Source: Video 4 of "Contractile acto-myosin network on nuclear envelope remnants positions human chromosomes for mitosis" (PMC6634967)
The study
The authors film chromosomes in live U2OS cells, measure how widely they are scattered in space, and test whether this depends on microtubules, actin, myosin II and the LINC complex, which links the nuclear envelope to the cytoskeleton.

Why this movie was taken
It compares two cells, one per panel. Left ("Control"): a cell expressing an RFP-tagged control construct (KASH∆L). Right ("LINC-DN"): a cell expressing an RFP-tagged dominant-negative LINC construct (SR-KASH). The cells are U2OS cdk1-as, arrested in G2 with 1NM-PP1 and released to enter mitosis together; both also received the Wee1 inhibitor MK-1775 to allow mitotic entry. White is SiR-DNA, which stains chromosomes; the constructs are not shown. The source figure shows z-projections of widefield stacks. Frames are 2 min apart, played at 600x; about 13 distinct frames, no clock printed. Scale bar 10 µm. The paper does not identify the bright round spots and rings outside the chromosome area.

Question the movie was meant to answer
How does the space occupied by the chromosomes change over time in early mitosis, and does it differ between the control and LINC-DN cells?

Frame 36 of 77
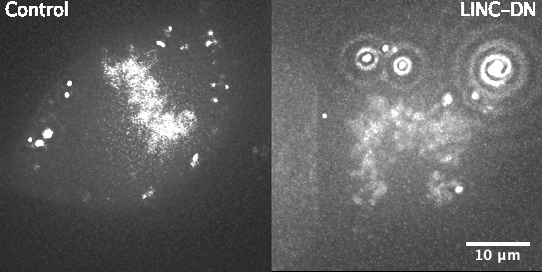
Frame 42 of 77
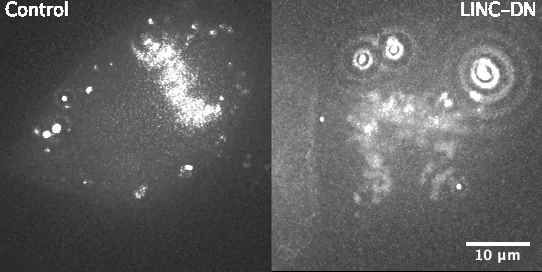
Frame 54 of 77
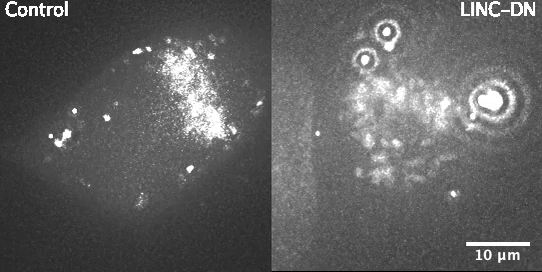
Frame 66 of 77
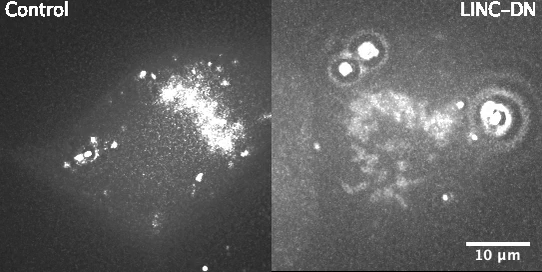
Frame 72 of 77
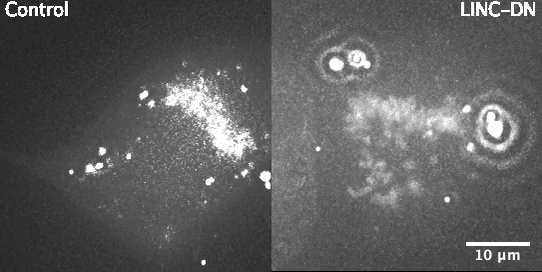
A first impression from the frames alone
One leg's chromosomes seem to cross the open side to join the other leg, leaving a bar plus a cluster on one side only. Seen: at 12-14 min the arch has two separate legs with thin curled rods in the leg on the side of the large bright body. By 16-18 min those rods stretch across the open side. By 20-24 min that leg is gone and the non-bar chromosomes form one cluster below the opposite half of the bar, roughly 10-12 µm from it. The group therefore seems to move several µm sideways in about 6 min, toward the other leg instead of up into the arch. Established: peripheral chromosomes can be carried along microtubules toward a pole before they congress, and chromosomes behind a pole align late. Inference: the last frames could show a forming plate seen edge-on plus polar chromosomes around or behind one pole. The latecomers would then come from the parts of the arch that lay farthest out, so position at breakdown would predict alignment delay chromosome by chromosome. This is more specific than the general statement that the mass stays scattered.

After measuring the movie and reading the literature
Stray chromosomes gather on one side, align late
In one dividing human cell expressing a construct that blocks the LINC complex, stray chromosome signal beside the forming plate shifted a few micrometres to one side, probably a view of the 'behind the spindle pole' chromosomes the authors already report.

The test this claim most needs, following single chromosomes in depth with a pole marker, cannot be run on Video 4. The test that could be run, balancing the light, came out against a full transfer. Below the bar, signal falls from 120k to 65k between 12 and 24 min: the right side loses 52k, the middle gains 6k and the left loses 10k. So the statement that one leg's chromosomes joined the other leg is not shown, and no single rod was followed across.

What is seen, in one of one LINC-DN cells in this movie, is narrower. The chromosomes form an arch with two legs at 8-12 min. Rods appear in the gap at 16-18 min, and a loose cluster lies below the left half of the bar at 20-24 min. The right side holds 0.49 of the lower signal at 12 min and 0.11 at 24 min, with a rebound to 0.36 at 18 min. Material right of the left leg shifts about 3.3 µm from 14 to 20 min, although loss of right-hand light would shift this value too. The bar keeps its width, and registration from 14 to 20 min needs no rotation. From 12 to 20 min, however, a weak fit prefers 24°, and cytoplasmic bodies move by tens of pixels. A roll or focus change is therefore a serious rival, about 28%.

My best guess, about 60%, is that the concavity holds a spindle pole and that these are back-of-spindle chromosomes of mixed fate: some shift around, some join the plate, some leave focus. In the Video 7 LINC-DN cell tubulin does lie inside such a horseshoe and one cluster later sits behind that pole, but the measured gap did not clearly close. One pnBB cell keeps a one-sided cluster without crossing; one nocodazole cell shows no legs. The cause is untested.

The source paper shows this cell in Fig 2D and reports that LINC-DN cells keep chromosomes behind poles more often and that such cells align late. The nearest opened paper, PMC13258745, tracks single polar kinetochores with poles after local myosin II inhibition: 23 of 30 failed to congress. The position-delay idea is thus already in print. What would be left as new is group gathering from both sides of a pole into one cluster. It rests on one measured cell and one look-alike, and known poleward movement could produce it. I score it low.

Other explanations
(a) 3D roll, reshaping or focus change as the main cause, about 28%. For: total below the bar falls 120k to 65k, granules and large bodies move by tens of pixels, 24° fit for 12-20 min. Against: constant bar width, rods seen in the gap, 0° fit for 14-20 min. Not excluded.
(b) Right leg joined the bar and the cluster is the old left leg, about 10%. For: one component ends by the bar and left signal does not grow overall. Against: the middle zone holds 14k-30k at 18-22 min against about 6k at 14-16 min.
(c) Splice, repeated-frame or display artefact, about 2%. Against: regular 13-image structure and low saturation.

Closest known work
Nearest opened: PMC13258745 (passages). Same group, U2OS with azBB: polar kinetochores tracked in 3D with poles; 23 of 30 failed to congress after azBB while all did in controls; angle about the pole plotted over time. This covers most of the finder's position-predicts-delay idea. Differs: azBB not LINC-DN; single kinetochores, not a group. Left as new: at most a group from two sides of a pole ending in one cluster.
PMC6634967 (source, opened in part): same cell and same delay at cell level; no tracks around a pole.
PMC9101661 (review passages): peripheral polar chromosomes first move poleward, then align late; route depends on initial position.
Koprivec 2026 (microtubule pivoting of polar chromosomes): known only through PMC13258745, not opened.
PMC6406671, PMC12540835, PMC9066052: search abstracts only.

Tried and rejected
Transfer by light bookkeeping: came out against a full transfer. In-plane rotation: 0° for 14-20 min but 24° for 12-20 min, so not cleanly rejected. Foreshortening: not supported by constant bar width. Arm closure in Video 7: inconclusive. Rod-by-rod tracking: not attempted beyond listing components, since 2 min gaps in a projection leave identity uncertain. Cannot be run: depth, pole and kinetochore tests.

